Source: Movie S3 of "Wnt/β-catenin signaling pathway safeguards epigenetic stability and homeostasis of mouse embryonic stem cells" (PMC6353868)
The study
The authors keep mouse embryonic stem cells in serum + LIF medium for few passages ("young passage") or many passages ("old passage") and compare their Wnt/β-catenin signalling, DNA methylation and ability to differentiate.

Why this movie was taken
It is part of the differentiation test, one of four movies covering young- and old-passage cells of two lines (E14 and GS1). This one shows embryoid bodies made from old-passage E14 cells (about 70 passages; no genetic modification stated), at day 12 of differentiation. Cells were aggregated in hanging drops without LIF for 2 days, grown in suspension, and moved on day 5 onto gelatin-coated dishes. Single panel, greyscale transmitted light, no fluorescent marker. One frame every 10 s; the printed clock (mm:ss) runs from 00:00 to 05:00. Scale bar 1000 µm.

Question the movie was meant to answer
What do embryoid bodies from old-passage E14 cells look like at day 12, and is there any spontaneous beating or other movement during the recording?

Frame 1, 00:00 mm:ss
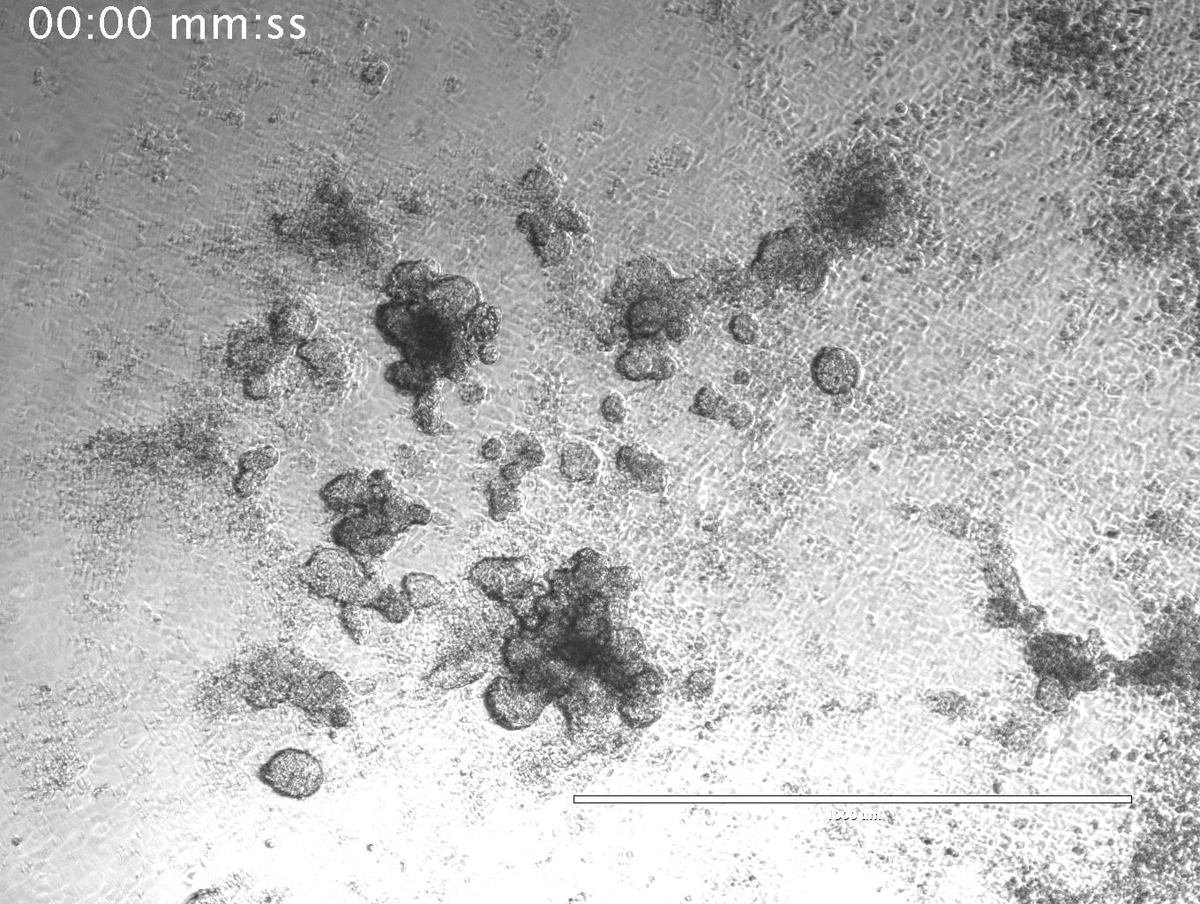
These are embryoid bodies, aggregates of mouse embryonic stem cells that begin to differentiate once LIF, which supports self-renewal, is withdrawn. Cells inside an aggregate signal to one another, partly through Wnt/β-catenin, and normally form derivatives of all three germ layers. After plating on gelatin, the outer cells spread while the core stays multilayered. In other mouse ES cultures, mesoderm often yields cardiomyocytes by about days 8 to 12, and these contract spontaneously through cycling calcium, coupled by gap junctions. Beating is therefore a label-free readout of cardiac differentiation, and the movie asks whether cells after about 70 passages still show it.

At day 12 the culture is attached and heterogeneous. Flattened cells have spread into a nearly continuous sheet, with cell outlines resolved across much of the field. On it sit compact, lobed masses up to roughly 300 µm across, dark because many cell layers block the light, along with smooth spheres of about 80 µm. To one side, dense cell strands link larger piles. The smooth, tightly packed lobes could be poorly differentiated colonies or epithelial buds; without markers, shape cannot decide. One frame cannot show beating, and at one frame per 10 s, contractions would appear only as irregular displacements, not a measurable rhythm.

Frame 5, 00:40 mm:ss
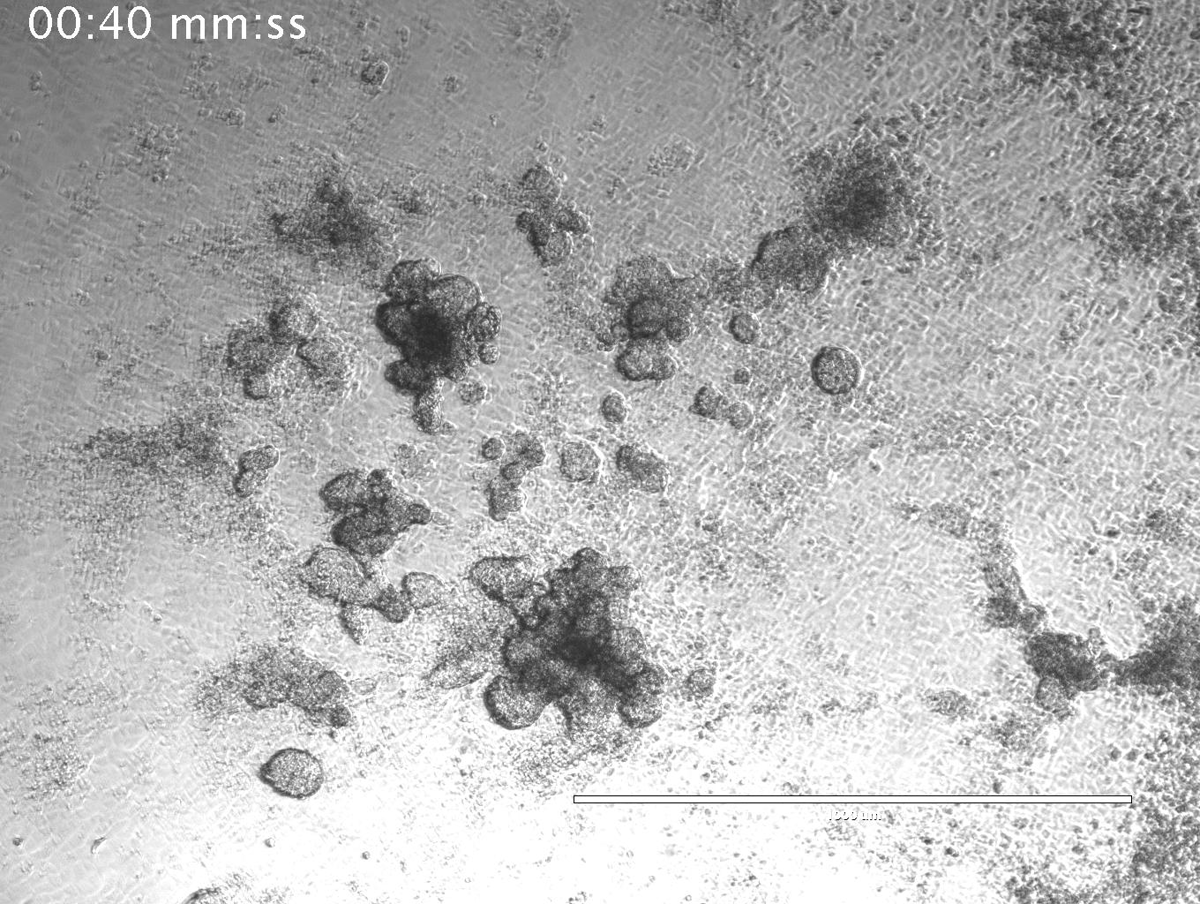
The old-passage embryoid bodies show no contraction over these 40 s. The lobed masses, the smooth spheres and the strand linking the larger piles keep the same outlines and spacing in every sampled frame, and the surrounding sheet is not tugged, as it probably would be if an attached mass were shortening beside it.

What does move is loose material. Small rounded bodies, probably detached cells, clumps or debris, cross the field in nearly the same direction at typically 10 to 20 µm per second, passing over masses and sheet alike. A shared direction at that speed fits carriage by flowing medium, not crawling, and the attached tissue does not follow it.

The stillness argues against strong, frequent beating here but does not exclude it. Cardiomyocytes in other mouse ES cultures often contract about once a second, each shortening lasting a fraction of a second, so five snapshots could all fall in relaxation. Weak beating deep in a dark, multilayered core could also be hidden. Cells crawling at typical rates of tens of micrometres per hour would move less than a micrometre in this time, so spreading and rearrangement could continue unseen.

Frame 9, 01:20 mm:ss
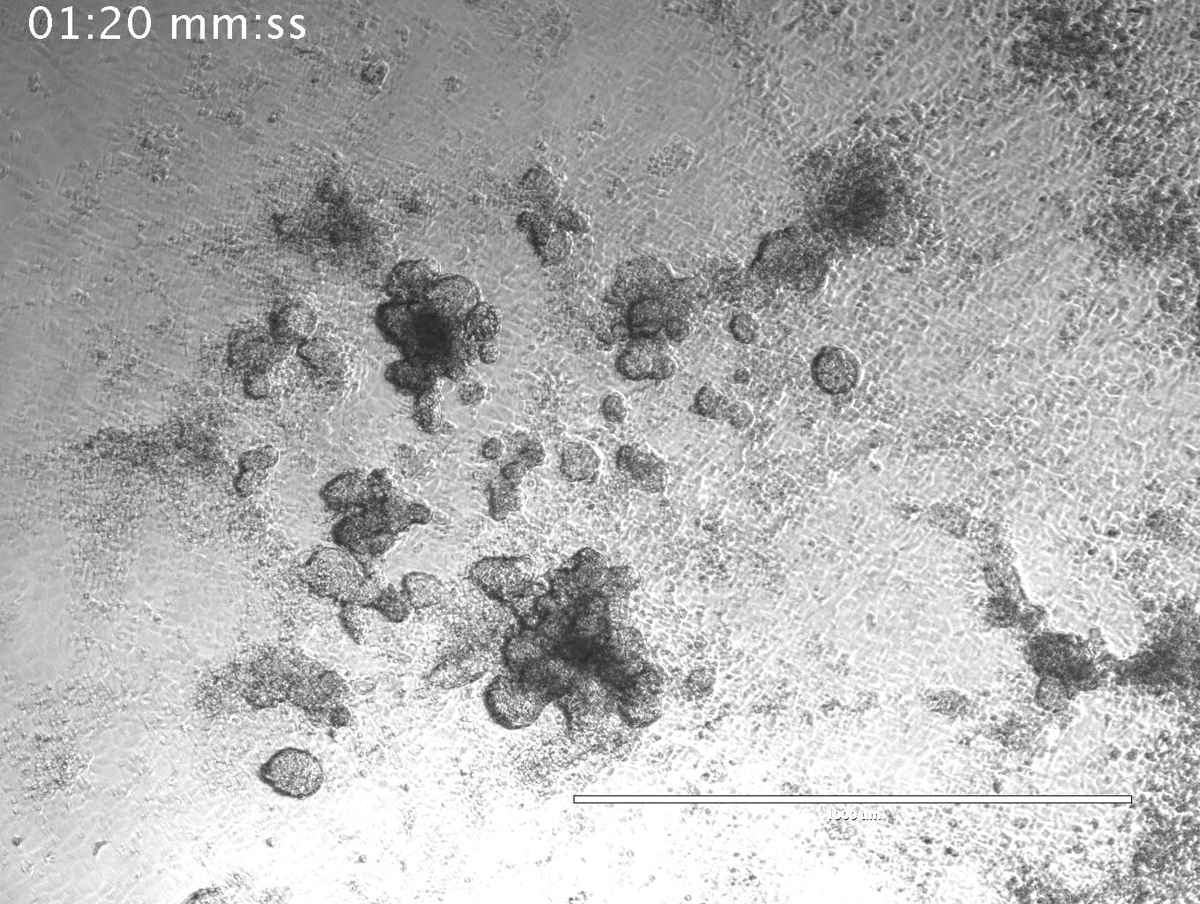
The old-passage embryoid bodies stay mechanically quiet: from 00:40 to 01:20 no lobe, strand or patch of the surrounding sheet shortens or shifts. Even the large lobed mass, where a contracting region should displace the buds at its edge, keeps its outline.

The case against frequent beating grows stronger with nine snapshots since the start. If a mass spent about a third of each cycle contracted, all nine would miss it only about 3% of the time, assuming independent timing. Sparse or brief beats, at a tenth of the time, would still escape nearly 40% of the time, and small twitches could fall below resolution. So the movie gives no sign of working cardiomyocytes in this field, but cannot show that cardiac differentiation failed.

Loose bodies keep streaming past in the same direction. One slows from about 14 to a few micrometres per second as it crosses the sheet, probably because it is sinking into slower medium near the cells. The smooth spheres hold their places in this same flow, so they are probably attached to the sheet rather than resting free in the medium.

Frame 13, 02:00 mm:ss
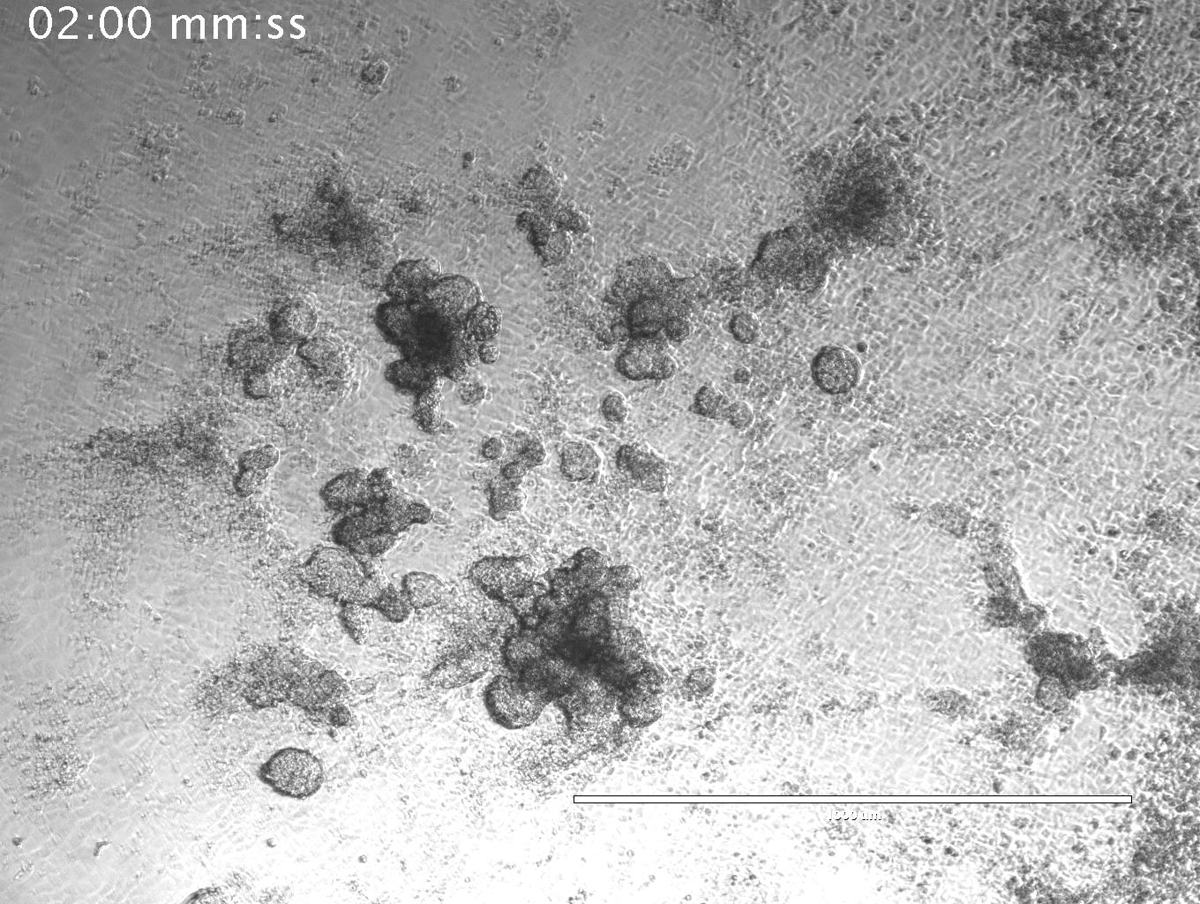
The old-passage embryoid bodies again show no contraction: between 01:20 and 02:00 the lobed masses, the strands and the surrounding sheet keep their outlines and spacing. With thirteen snapshots, a region contracted for a third of each cycle would now be missed less than 1% of the time if the samples were independent, but one contracted for a tenth would still be missed about 25% of the time. Beating below this resolution, or outside this field, remains possible.

Two of the many drifting bodies, each roughly 15 to 20 µm across, now come nearly to rest, one beside a smooth sphere and one over open sheet. The first travels about 500 µm, passing over a dark pile, and slows from about 20 µm per second to about 3 before it reaches the sphere's edge. The second slows in the same way. Both are probably loose, rounded cells or small clumps settling out of the moving medium. Division or shedding at their resting places is ruled out, because their approach can be followed from elsewhere. The sphere does not yield as the body arrives, which supports its attachment.

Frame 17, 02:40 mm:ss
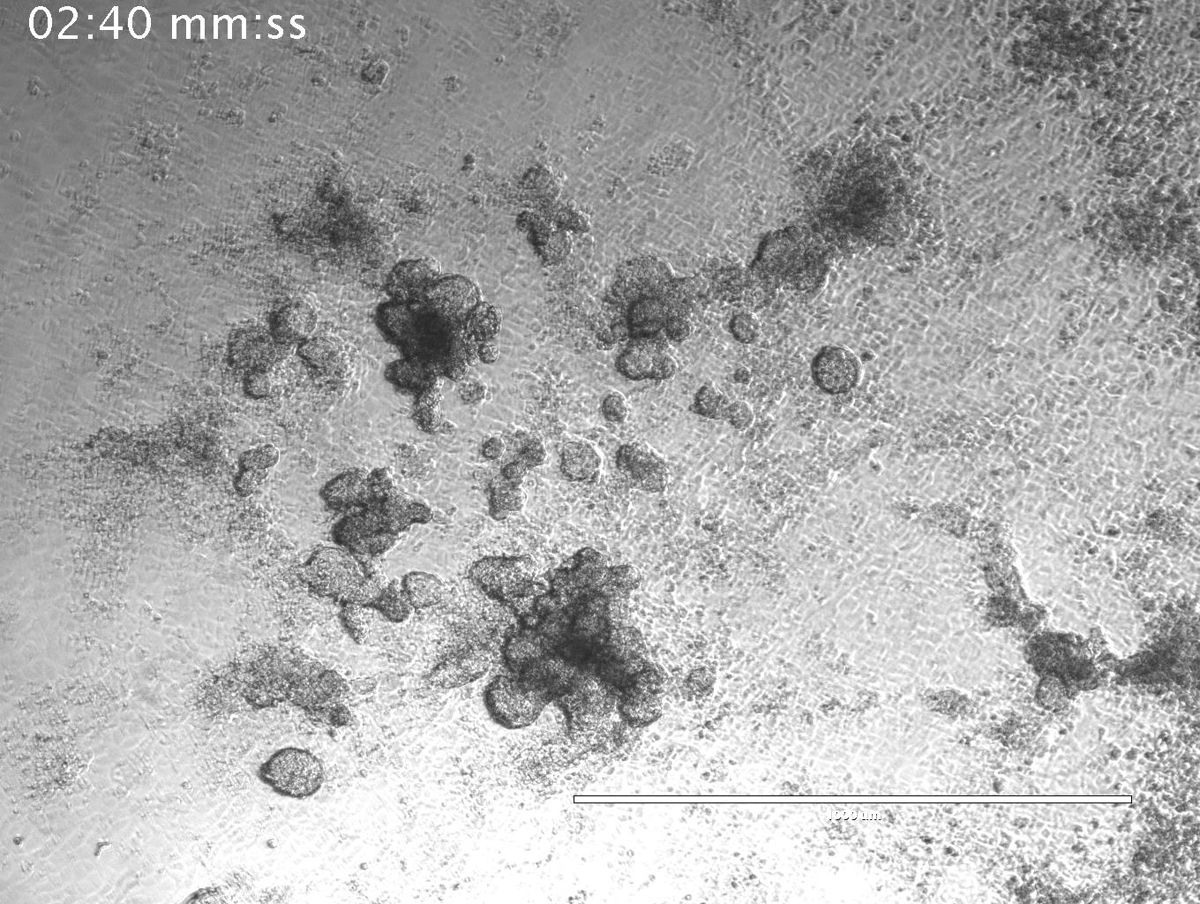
The old-passage embryoid bodies remain mechanically still from 02:00 to 02:40. Neither the lobed masses nor the smooth spheres shorten or bulge, and the strands between the piles and the spread sheet show no rhythmic or one-off pull. After seventeen snapshots, beating that occupied a tenth of each cycle would still escape about 17% of the time, if the samples were independent. The absence of visible contraction therefore keeps getting firmer, but it still cannot show whether cardiomyocytes are absent, present but silent, or beating too briefly or weakly to be caught.

The small dark body beside the smooth sphere shifts by roughly 15 to 20 µm, while the sphere and the sheet under it stay in place. At about 0.4 µm per second this is far faster than typical crawling of ES-derived cells, so it is probably a loose cell or debris nudged by the medium. Its counterpart over open sheet barely moves and may have settled or stuck.

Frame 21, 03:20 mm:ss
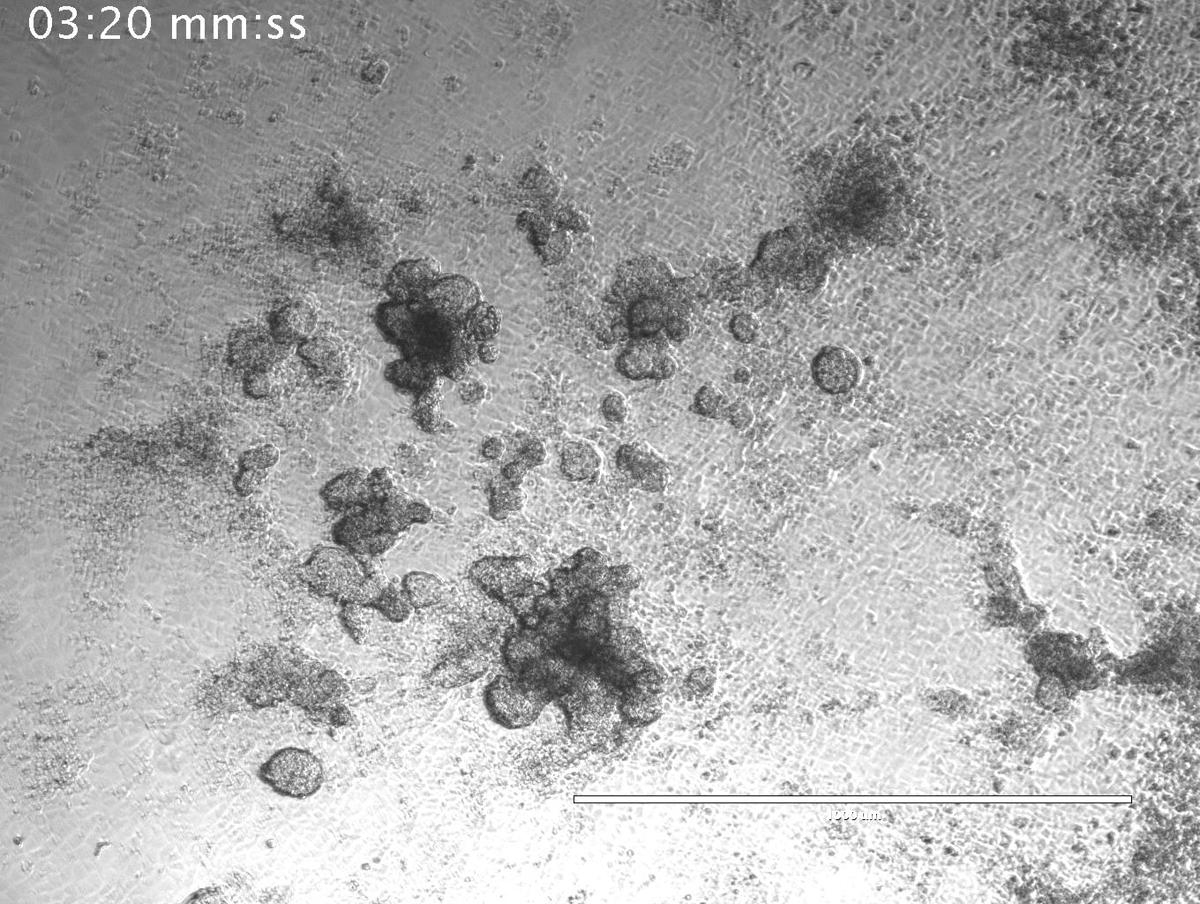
The old-passage embryoid bodies stay mechanically quiet from 02:40 to 03:20. The lobed masses keep their outlines, the strands between the larger piles neither tighten nor slacken, and the sheet beside them is not pulled. With twenty-one snapshots, beating that filled a tenth of each cycle would be missed about 11% of the time if samples were independent, but beating that filled a twentieth would still escape about a third of the time. No functional sign of cardiomyocytes has appeared in this field, though quiescent ones would look the same.

The small dark body beside the smooth sphere now shifts by no more than about 10 µm, so it has slowed and may be settling on the sheet or catching on it. Faint, out-of-focus bodies also come and go over the otherwise still tissue. They are probably loose cells or debris drifting in the medium above it, which fits passive transport rather than contraction.

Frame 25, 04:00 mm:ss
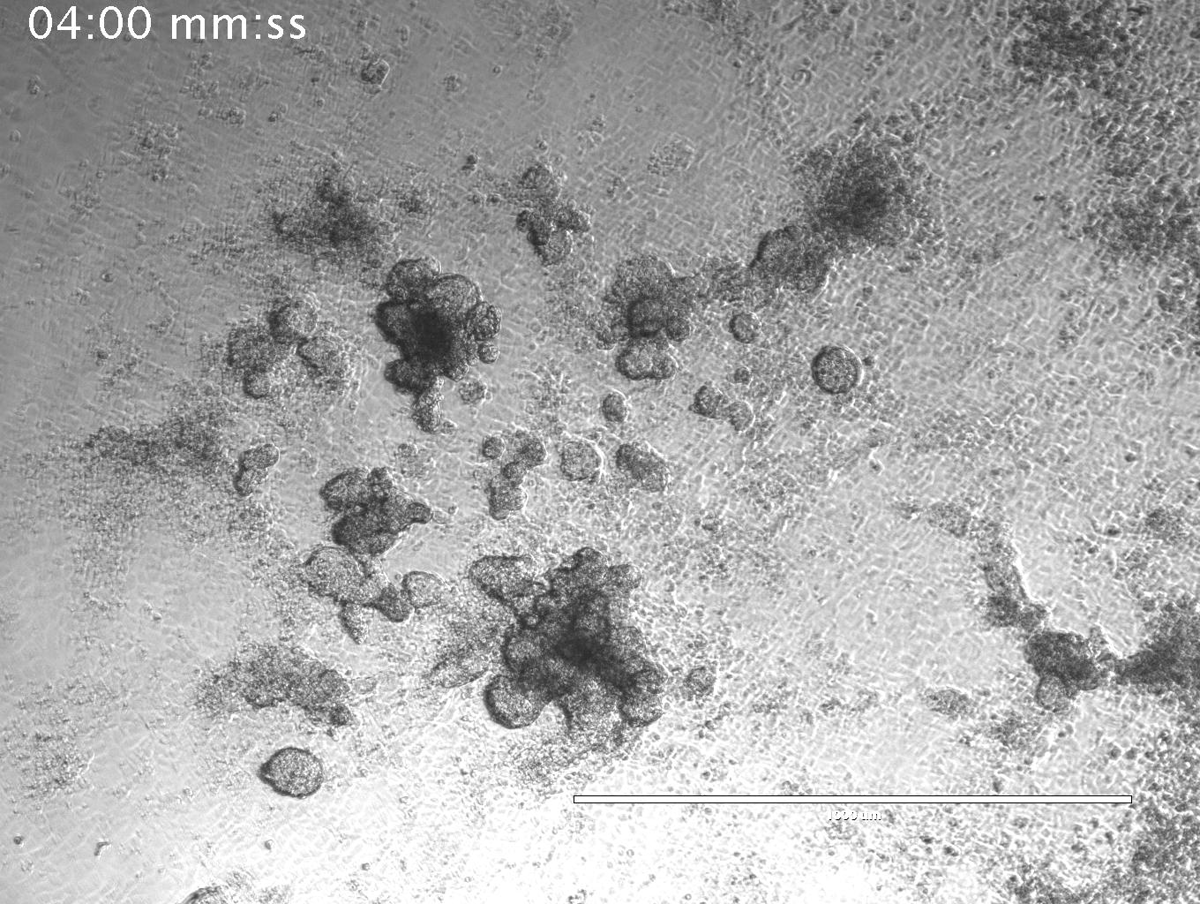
The old-passage embryoid bodies still show no contraction from 03:20 to 04:00: the lobed masses, the smooth spheres, the strands between the piles and the sheet at their margins all hold position. With twenty-five snapshots, beating that filled a tenth of each cycle would be missed about 7% of the time, and a twentieth about 28%. Those figures assume independent samples. A very regular beat whose period divides evenly into 10 s would be caught at the same phase every time, although spontaneous beating in other embryoid bodies usually drifts enough to make a lasting match unlikely.

The small dark body beside the smooth sphere now stays put, so it has probably settled or stuck, which fits passive transport.

The unchanged sheet also sets a loose limit on slower behaviour. Over four minutes, cells crawling at tens of micrometres per hour would move only a micrometre or two, about one pixel here, so ordinary migration could continue unseen.

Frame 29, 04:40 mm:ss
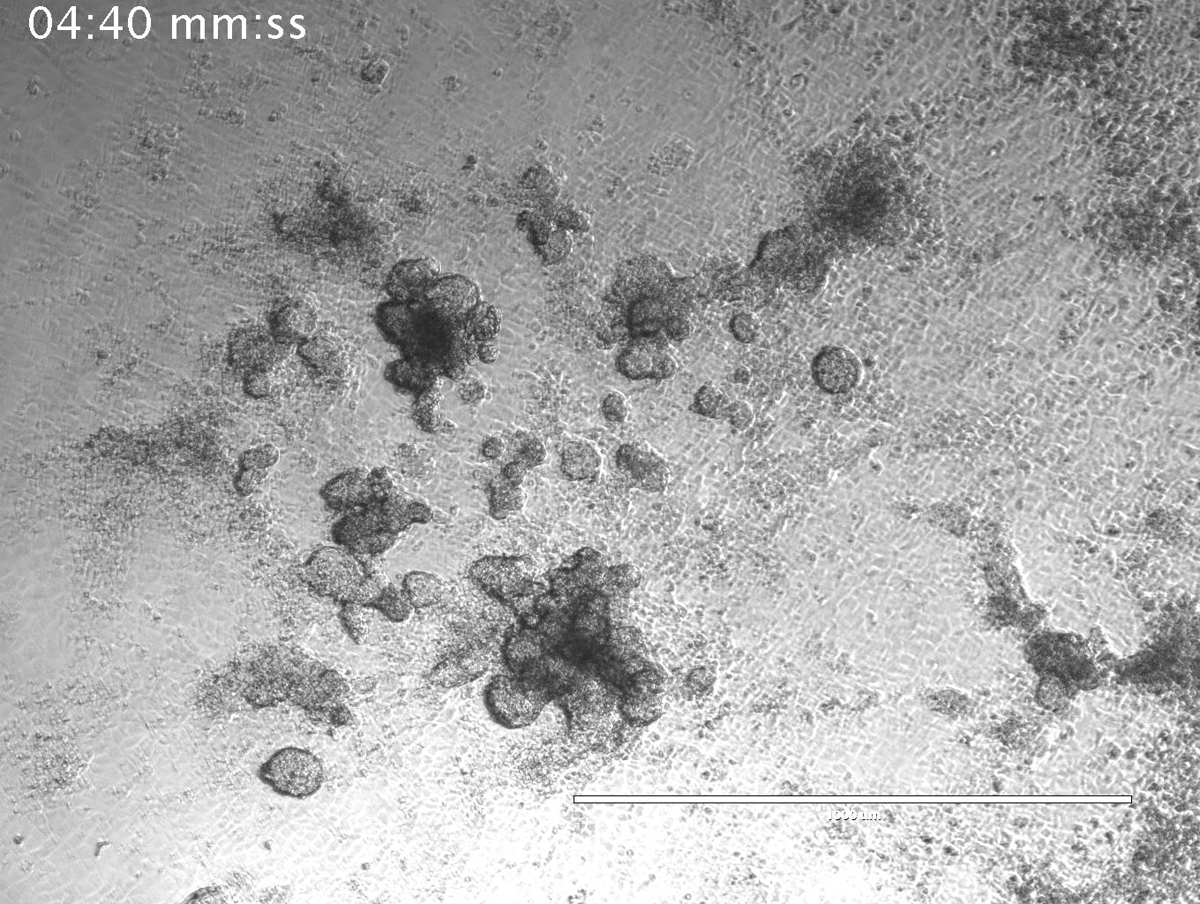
The old-passage embryoid bodies remain mechanically quiet from 04:00 to 04:40. The lobed masses, the smooth spheres, the strands between piles and the sheet around the largest mass all keep their outlines and positions, and the small dark body beside the smooth sphere stays where it settled. With twenty-nine snapshots, a beat filling a tenth of each cycle would be missed about 5% of the time and a twentieth about 23%, again assuming independent samples.

The tissue is therefore attached and spread but shows no detectable contractile function. Spreading alone does not indicate a cardiac fate, since many non-contractile derivatives also form sheets. In other mouse ES cultures, Wnt/β-catenin activity favours mesoderm early but hinders cardiac specification later, so altered Wnt signalling after long passage could plausibly reduce beating. That is a guess: this movie measures neither Wnt activity nor cell identity, and it has no young-passage comparison.

